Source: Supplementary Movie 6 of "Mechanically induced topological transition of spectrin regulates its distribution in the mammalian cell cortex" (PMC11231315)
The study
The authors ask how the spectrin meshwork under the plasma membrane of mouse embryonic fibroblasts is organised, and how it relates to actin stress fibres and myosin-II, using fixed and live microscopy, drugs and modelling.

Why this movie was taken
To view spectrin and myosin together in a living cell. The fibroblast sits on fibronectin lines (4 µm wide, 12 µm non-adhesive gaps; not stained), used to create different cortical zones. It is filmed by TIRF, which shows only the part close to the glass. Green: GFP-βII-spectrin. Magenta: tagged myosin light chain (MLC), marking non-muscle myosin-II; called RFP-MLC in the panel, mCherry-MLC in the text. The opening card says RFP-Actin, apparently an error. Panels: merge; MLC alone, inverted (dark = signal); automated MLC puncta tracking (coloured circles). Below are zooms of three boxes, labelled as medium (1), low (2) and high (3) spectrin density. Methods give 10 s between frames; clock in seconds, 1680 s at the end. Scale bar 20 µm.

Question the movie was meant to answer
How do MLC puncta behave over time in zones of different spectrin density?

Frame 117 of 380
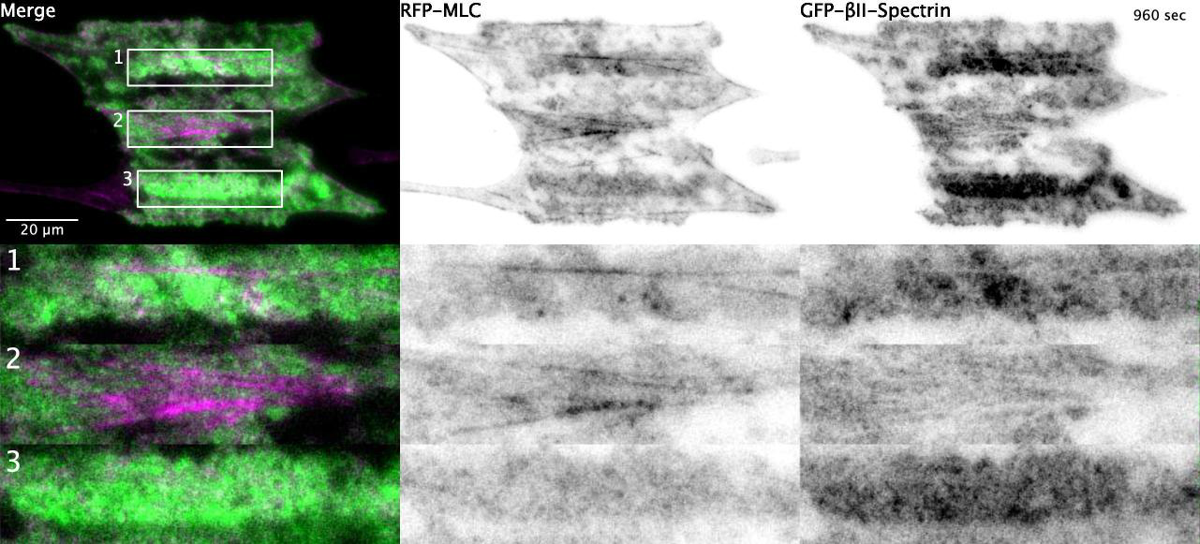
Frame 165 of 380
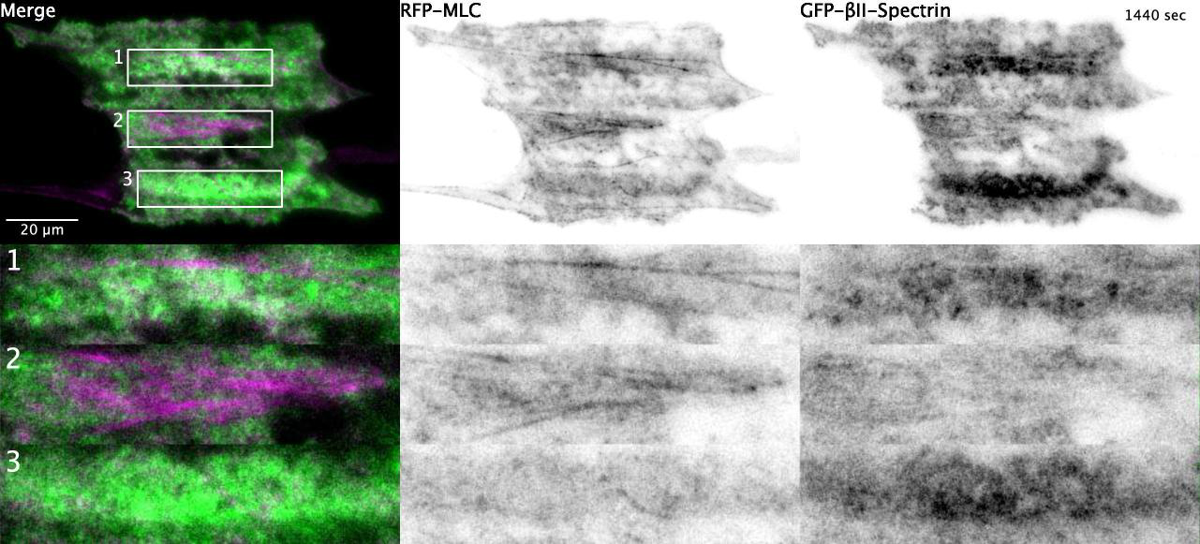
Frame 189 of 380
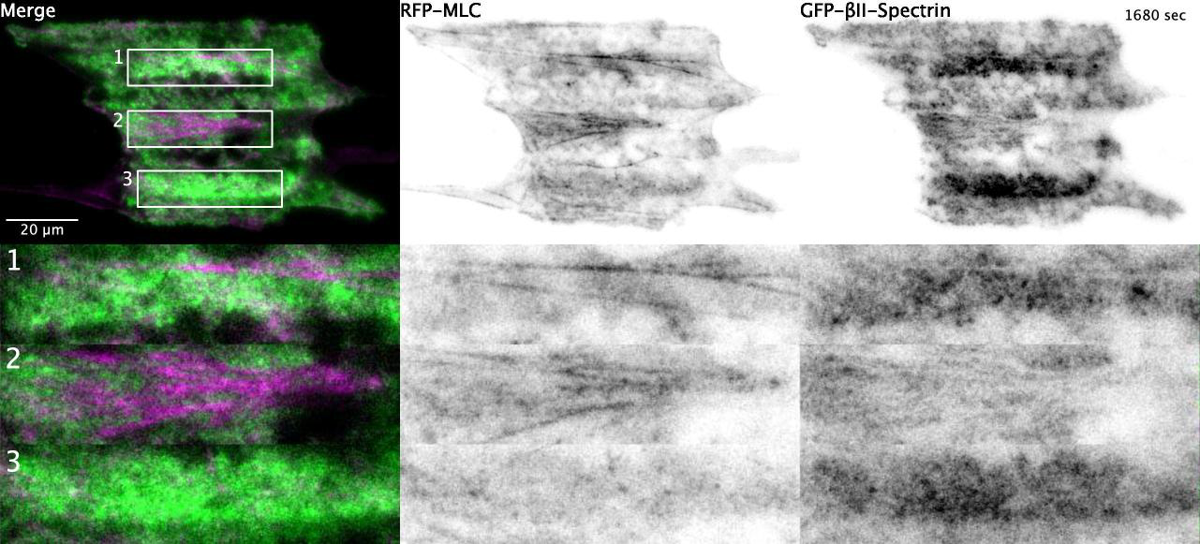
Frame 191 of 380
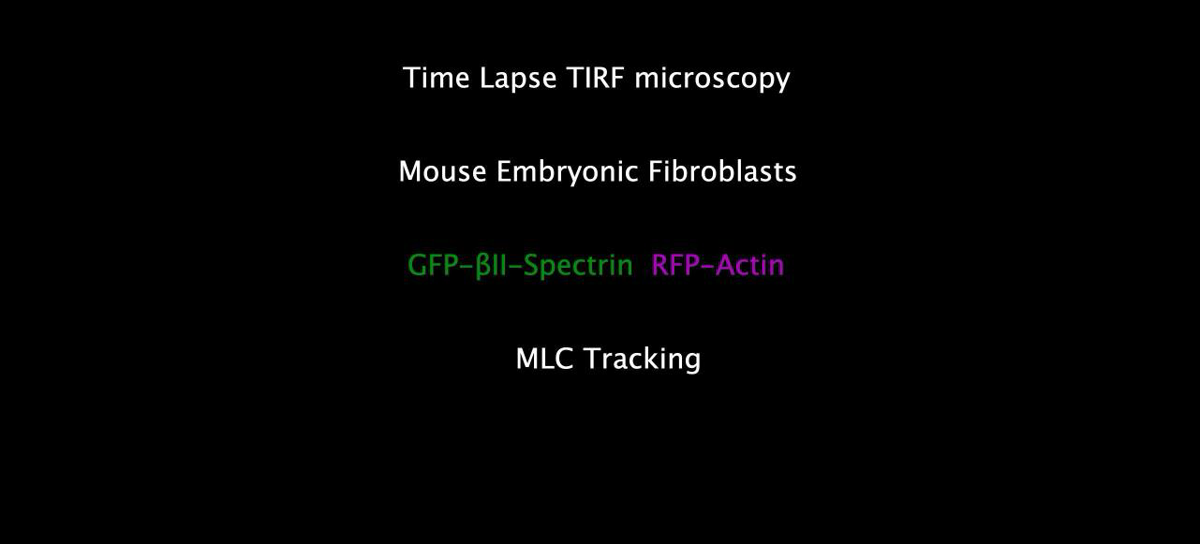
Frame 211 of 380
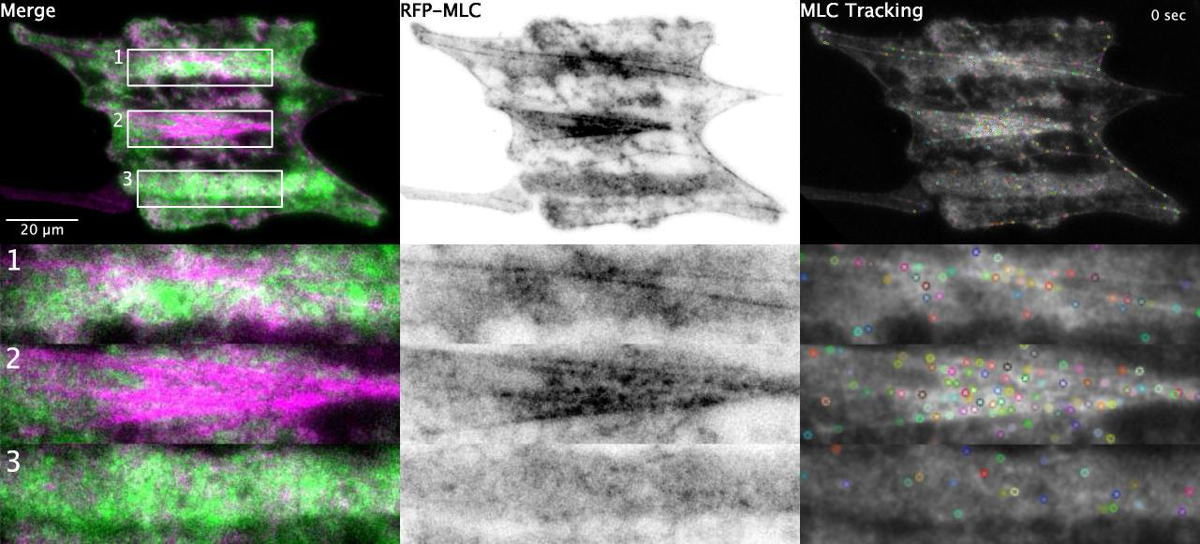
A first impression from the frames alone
A myosin pulse spreads by local addition and leaves an oblique line, possibly a nascent fibre. Seen: MLC gathers beside the patch from about 1000 s, then fills the spectrin-poor strip by 1210-1270 s. It is mostly gone by 1400 s, but an oblique MLC streak remains, and myosin builds along it again from about 1560 s. In the tracking replay no visible track spans patch to strip, and at 1680 s puncta lie in a line along the streak. Known: in other cells, cortical myosin pulses can organise stress fibres (PMC7877910). Inference: a disordered pulse may be leaving aligned actin at the border of the spectrin meshwork, turning mixed cortex into fibre cortex. Short-range flow with lost track identities is the main alternative.

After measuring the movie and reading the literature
Part of the line predates the myosin pulse
In one cell, a myosin burst appeared beside a spectrin patch, but at least the left part of the oblique line it seemed to leave was there beforehand, and spectrin brightened with the myosin, so the apparent spread may partly be the cell surface settling onto the glass.

The first reader saw myosin gather beside a spectrin patch, fill the dim strip next to it, fade, and leave an oblique line that might be a newborn fibre. The burst is real. That it created the line from disordered cortex is not supported; whether it extended an existing line is undecided. Everything here is one event in one cell.

Two needed tests come first because they limit the answer. Actin, adhesions and a membrane marker were not imaged, so what the line is and why the strip brightens cannot be settled. And when I fitted the line only on its left and extrapolated through the burst site, the right part beat its background in just 1 of 5 windows before 980 s, then in 3 of 3 from 1120 s. So I cannot show the line ran through the burst site beforehand.

Elsewhere it did. The left part stands above background at 600-840 s (10.1 against a null maximum of 5.7), and the middle part, predicted from the left, beats every null offset in 5 of 5 windows from 400 to 980 s. Strip myosin starts rising only around 1000 s. The line drifts by about 1.6 µm, as neighbouring fibres do, and it also brightens ten micrometres or more from the burst. My leading view, about 60%, is that a burst overlay an existing fibre and hid part of it; extension or reinforcement by the burst is about 30%.

"Spreads" is too strong. Strip myosin rises from 37 to 107 units, but the outer strip is no later than the inner, and the patch-to-strip lag is zero. No track joined the two in 28 sampled frames. That suits local appearance, yet spectrin also doubles in the strip, with or slightly before myosin. Cortex settling into the TIRF field could do this. Against that being everything, myosin later falls while spectrin stays up, and an earlier myosin peak at 830 s has no spectrin partner.

Nor was the burst unique: the strip had myosin peaks at 400, 830 and 1260 s, and only the last was followed by a line clear at the site.

The source paper already reports stochastic myosin pulses at spectrin-rich cortex, favours local recruitment and says they dissipate (Fig. 7; Supplementary Fig. 9). Pulse-made cortical stress fibres are known from PMC7877910. Neither other movie I opened shows myosin.

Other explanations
1. The burst extends or reinforces an existing line through the pulse site (about 30%). For: right segment fails before 920 s and passes in 3 of 3 windows from 1120 s, during the burst. Against: it already passes narrowly at 920-980 s; a faint trace appears from about 800 s; the left gains too; 1 of 3 strip peaks only.

2. The burst makes the whole line de novo from disordered cortex (about 5%). For: precedent in PMC7877910. Against: left and middle parts are there first.

3. Membrane or cortex entering the TIRF field explains part of the strip rise (about 50%, compatible with any of the above). For: spectrin rises with or slightly before MLC; 2 of 3 MLC peaks have a spectrin peak within 90 s (400/400, 1260/1170 s). Against: the 830 s MLC peak has no spectrin peak at the same threshold; spectrin stays up (normalised 0.71-0.86) when MLC falls, so myosin itself also changes. Spectrin is not a membrane reference.

4. Short-range flow with lost track identities (about 15% as the source of strip myosin). For: 10 s sampling and crowding leave it open. Against: best patch-to-strip lag 0 (r 0.66), no inner-to-outer front, net displacement about 0.25 µm in 320 s, no joining track in sampled frames.

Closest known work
Nearest: PMC7877910 (opened at passages). Myosin-II pulses reorganise ventral cortex into thin cortical stress fibres without precursors, mostly under the nucleus. Same: TIRF of ventral cortex, pulses, line-like product; F-actin there includes MEFs. Differs: that study images actin and adhesions and reports de novo bundles; here part of the line precedes the burst and neither was imaged. Left as new: at most one event in which a burst may extend an existing line at the border of a spectrin patch.

PMC11231315 (source, opened at passages and figures): pulses and local recruitment; no fibre from a pulse.

PMC7547731 (opened at passages): complementary spectrin and actomyosin territories in MEFs, also on fibronectin lines; no pulse-made fibre in the passages read.

PMC4714978 (abstract opening only): lateral fusion of arcs into thicker bundles; a lead for drifting fibres.

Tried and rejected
- My first claim, that the whole line was shown to predate the pulse: narrowed, because extrapolation from the left fit failed on the right in most early windows. The collinearity at 720-840 s in a check used a right fit (4.3) below its null (p99 7.4), so it is not evidence alone.
- Middle-segment mirrored-slope null in a check was contaminated by crossing brighter structures; the same-slope null in a check replaces it.
- Left line at 200-600 s: continuous by eye in a check but not above null, so not claimed.
- Overview panel for the part cropped out before 800 s: too crowded.
- Steep strip streak: no stable direction.
- Artefacts: no repeated frames by frame difference, negligible saturation in the MLC zoom, replay matches first pass at r about 0.99, mean MLC 57-61 after 840 s, so bleaching does not make the pulse.

